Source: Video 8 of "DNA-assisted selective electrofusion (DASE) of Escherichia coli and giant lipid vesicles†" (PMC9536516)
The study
The authors make giant spheroplasts from E. coli HST08 (outer membrane and cell wall removed, then grown in penicillin G), mix them with synthetic giant lipid vesicles (DOPC), and test ways of fusing the two with a DC electric pulse. Contact before the pulse is made either by an AC field or by cholesterol-anchored DNA constructs.

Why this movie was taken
It is the cargo test in the "L-DASE" condition. Spheroplasts and vesicles carry complementary DNA Linkers and were mixed for 2 h; no AC field is used. The pulse protocol is 50 µs, 600 V/mm; its exact time in this movie is not stated. Red: FM4-64, spheroplast membrane. Blue: ATTO390-DPPE, vesicle membrane. Green: YOYO-1, loaded in the vesicles, a dye that is much brighter when bound to double-stranded DNA. The spheroplast nucleoid is not otherwise stained. Single panel, spinning-disk confocal, 60× objective, 19 frames about 0.34 s apart, clock 0.00 to 6.12 s. Scale bar 10 µm.

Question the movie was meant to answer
What happens to the YOYO-1 signal, inside and outside the vesicles, and to the two kinds of membrane over the recording?

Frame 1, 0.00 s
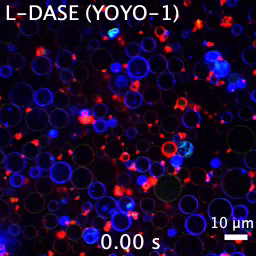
Two kinds of membrane compartment are being asked to join. The giant spheroplasts are E. coli cells stripped of outer membrane and wall, leaving cytoplasm and chromosome behind a single inner membrane, marked by FM4-64. The vesicles are bare DOPC bilayers, marked by ATTO390-DPPE, carrying YOYO-1 but no genome. Base-pairing of the cholesterol-anchored Linkers should hold the membranes close, but docking alone does not merge them. The pulse should charge and porate the membranes, letting them fuse where they touch. YOYO-1 that reached a chromosome would brighten, but brightening alone could not separate fusion from leaked dye entering a porated cell.

At the start most compartments look separate: many vesicles are round, with dark lumens, as expected for dye without DNA, and FM4-64 structures, from small bodies to a few clear rings, sit against some of them. One large FM4-64-ringed spheroplast abuts a vesicle already bright with patchy YOYO-1, and a few other compartments are also bright, so some dye has probably met DNA (Linkers or released chromosome) or is concentrated there. Faint YOYO-1 inside a few spheroplasts suggests slight earlier uptake. Weak FM4-64 on some vesicle rims probably reflects dye exchange, so shared colour alone is not proof of fusion. Nothing shows whether the pulse has been given.

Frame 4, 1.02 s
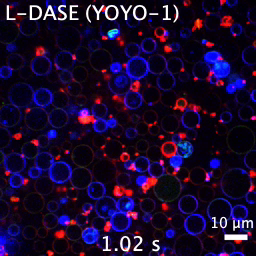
The docked compartments stay separate through this second: no vesicle visibly merges with a spheroplast, bursts or changes size. The large FM4-64-ringed spheroplast still abuts the patchy YOYO-1-bright vesicle, with the boundary between them intact and no clear brightening of the spheroplast lumen. Dye has therefore not detectably reached its chromosome, and FM4-64 and ATTO390-DPPE remain on their own sides of the contact.

The patches inside that vesicle do rearrange, while its outline holds. Because they carry ATTO390-DPPE as well as YOYO-1, they are probably mobile inner membranes or lipid clumps with bound dye or DNA, shifting by thermal motion. Small FM4-64 bodies jiggle or move in and out of the focal plane, whereas larger clusters keep their neighbours, consistent with adhesion by Linkers.

This supports the idea that docking alone does not drive fusion on this timescale. Either the pulse has not yet come, or it has had no effect visible here.

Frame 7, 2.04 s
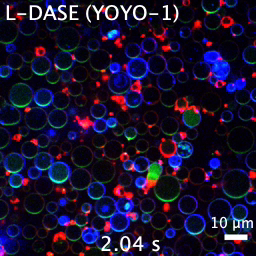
The pulse almost certainly lands between 1.70 and 2.04 s: after a quiet lead-in, the whole field responds within one frame interval. Many vesicles gain YOYO-1 on their rims, strongest as crescents on the same side, as expected if the field porates membranes along one axis. YOYO-1 is strongly cationic, so it was probably driven out through the cathode-facing pole, where it may have brightened on duplex Linker DNA.

Two vesicles touching FM4-64 clusters fill with YOYO-1. One is now elongated and brightest where it meets the spheroplasts, while ATTO390-DPPE still outlines its far end. This fits a fusion opening that lets chromosome or RNA meet the dye, although nucleic acid spilling through pores could also explain it.

A small ringed spheroplast has opened into the faint vesicle above it: the wall between them is gone and one elongated outline encloses both, so this is probably fusion, yet the shared lumen barely gains YOYO-1. Another spheroplast now caps a faint vesicle, with patchy YOYO-1 at their junction.

The large ringed spheroplast widens from about 7 to 8 µm and part of its FM4-64 rim dims, without YOYO-1 filling. Fusion with an unseen vesicle, water entry through pores or a change of focus could each do this.

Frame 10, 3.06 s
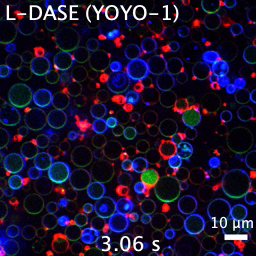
The elongated, YOYO-1-bright compartment completes its change into one body, which makes fusion much more likely than spilled nucleic acid alone. Over about a second it rounds, drawn toward the spheroplast side, while its uneven YOYO-1 evens out across a single lumen. Membrane tension probably pulled the joined shape round as the opening widened, and mixing spread the dye and its nucleic-acid partners. FM4-64 now extends from the contact around the rim, where ATTO390-DPPE has become hard to see, as expected from membrane flow plus lateral diffusion.

The joined small spheroplast and faint vesicle behave alike in membrane but not in contents: FM4-64 now encloses the shared outline, which is slowly becoming less elongated, while the lumen stays almost free of YOYO-1. Its spheroplast had perhaps lost its nucleic acid, or its vesicle held little dye. Around the other capped vesicle FM4-64 creeps down the rim from the contact, so a second membrane connection is likely there.

The other YOYO-1-filled vesicle keeps its ATTO390-DPPE rim, with FM4-64 confined to the contact, so a narrow opening or leakage through pores remains possible.

Elsewhere YOYO-1 crescents weaken, probably as dye spreads along membranes. The large ringed spheroplast keeps its new size, regains a closed FM4-64 rim and stays dark inside.

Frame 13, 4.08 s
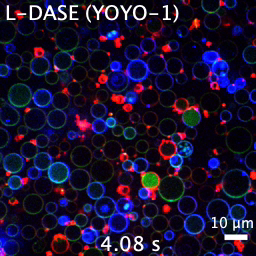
The brightest hybrid settles into a stable, rounded body. Its YOYO-1 stays bright and even, with no visible plume escaping, as expected if the dye is held on large nucleic acids, whether or not every pore has closed. FM4-64 spreads further, from a patchy rim to a nearly continuous ring. This fits spheroplast lipid mixing around one shared membrane, still attached to unfused FM4-64 bodies.

The YOYO-1-poor hybrid also approaches a sphere ringed by FM4-64, so two contacts now show the shape change and membrane mixing expected of full fusion, with very different contents. FM4-64 keeps advancing around the capped vesicle, whose YOYO-1 remains a patch near the spheroplast.

The other YOYO-1-filled vesicle keeps its ATTO390-DPPE rim, with FM4-64 restricted to the contact. An open, wide fusion neck should have allowed membrane mixing by now, so nucleic acid entering through transient pores, or a brief narrow connection, becomes more likely.

One spheroplast cluster that carried YOYO-1 from the start shows it again after fading, probably because it has moved back into focus, so it is not evidence of new uptake. On the large vesicle beside the bright hybrid, the YOYO-1 crescent evens out around the rim, supporting lateral spread.

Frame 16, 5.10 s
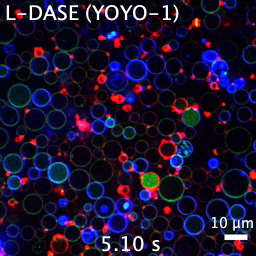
The system is settling, with no new fusion visible: the fast phase followed the pulse, and this interval mainly tests what lasts. The bright hybrid stays round, evenly filled with YOYO-1 and ringed by FM4-64, so it has not visibly collapsed or split. Large nucleic acids would hold the dye in place even if small pores remained open, so retention does not prove resealing. The YOYO-1-poor hybrid likewise stays round and FM4-64-ringed.

The other YOYO-1-filled vesicle also keeps a steady, dimmer lumen, so net entry of nucleic acid has probably ended. Its rim still carries ATTO390-DPPE, and FM4-64 stays at the contact. The FM4-64-ringed spheroplast next to the contact cluster remains round and separate, with only faint YOYO-1 inside. This again favours brief content transfer over full fusion, though a narrow neck could slow lipid mixing.

YOYO-1 persists on many vesicle rims, consistent with dye bound there. The large ringed spheroplast still shows no clear filling.

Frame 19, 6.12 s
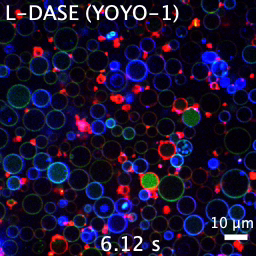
The response to the pulse has nearly run its course: for this last second most compartments hold the state they reached, about 4 s after the probable pulse. The bright hybrid keeps its YOYO-1 filling and FM4-64 rim, so joining proved lasting on this timescale. Its dye fills the lumen without condensing into a nucleoid-like body, which suggests that the partner is dispersed DNA, RNA (abundant in cytoplasm, though YOYO-1 is brightest on double-stranded DNA), or both.

The second hybrid keeps a continuous FM4-64 rim around a nearly dark lumen, so membranes can join without YOYO-1 filling. The second filled vesicle shows the converse: it holds its dimmer YOYO-1 and ATTO390-DPPE rim, with FM4-64 still at the contact. YOYO-1 filling is therefore neither necessary for fusion nor proof of it. The capped vesicle remains FM4-64-ringed, a probable third membrane connection.

The large ringed spheroplast keeps its enlarged size with at most a faint, steady haze inside, while its neighbour's internal patches keep shuffling. One small spheroplast still gains YOYO-1 slowly, probably from dye entering through pores. Most vesicles retain dark lumens and weak YOYO-1 rims, and the medium stays dark, as expected if leaked dye is dilute or unbound.

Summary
Linker DNA holds wall-less E. coli spheroplasts against DOPC vesicles, and the field pulse then porates the membranes so that some contacts can join. Until 1.70 s docked compartments stayed separate. By 2.04 s YOYO-1 had appeared on many vesicle rims, as crescents on the same pole, placing the probable pulse in that interval. Two contacts then behaved as fusions. In one, an elongated body filled with bright YOYO-1 rounded by 3.06 s while FM4-64 spread around its rim. In the other, a small ringed spheroplast opened into a faint vesicle by 2.04 s, and the joined body became nearly round over about 2 s with an FM4-64 rim but an almost YOYO-1-free lumen.

A third contact probably joined too: a spheroplast capped a faint vesicle and FM4-64 advanced around the rim, with YOYO-1 only near the junction. Another vesicle filled with YOYO-1 yet kept its ATTO390-DPPE rim, so nucleic acid probably reached its dye through pores or a narrow neck. The large ringed spheroplast widened from about 7 to 8 µm at the pulse without visibly filling. From about 4 s most compartments held their states.

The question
Largely answered. Inside vesicles, YOYO-1 rose strongly in two spheroplast contacts (1.70 versus 2.04 s) and stayed to 6.12 s. Some other lumens brightened weakly, while most remained dark. Outside, the medium stayed dark, but YOYO-1 collected on vesicle rims as crescents that later evened out.

FM4-64 surrounded the bright hybrid as its ATTO390-DPPE became hard to see, and surrounded the dark hybrid and the capped vesicle. Most membranes stayed distinct. Fusion is therefore likely in two compartments and possible in a third. YOYO-1 alone neither proves nor excludes it, and the partner nucleic acid is unidentified.

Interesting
1. Content and membrane signals separate: one vesicle filled while keeping its ATTO390-DPPE rim, whereas a joined, rounded body gained FM4-64 with almost no YOYO-1. The first could be pore exchange; the second could be fusion with a spheroplast emptied of nucleic acid, or with a dye-poor vesicle. I am moderately sure of the split, unsure of its causes. Z-stacks, a chromosome label and a soluble spheroplast protein would test both.

2. YOYO-1 crescents began on one pole and spread around rims, perhaps reporting dye expelled onto mobile Linker duplexes. In the study's NSE YOYO-1 recording, presumably Linker-free, the pulse brought no such field-wide rim signal although one hybrid filled brightly, which supports Linker binding, though contact by AC field and vesicle density also differ. Adding DNase outside or reversing polarity would test this.

3. The bright hybrid's ATTO390-DPPE faded more than simple dilution by a smaller spheroplast would predict. Energy transfer to bright YOYO-1 or masking in the overlay might contribute; I am unsure. Separate channels, ATTO390 lifetime and recovery after YOYO-1 bleaching would distinguish these.

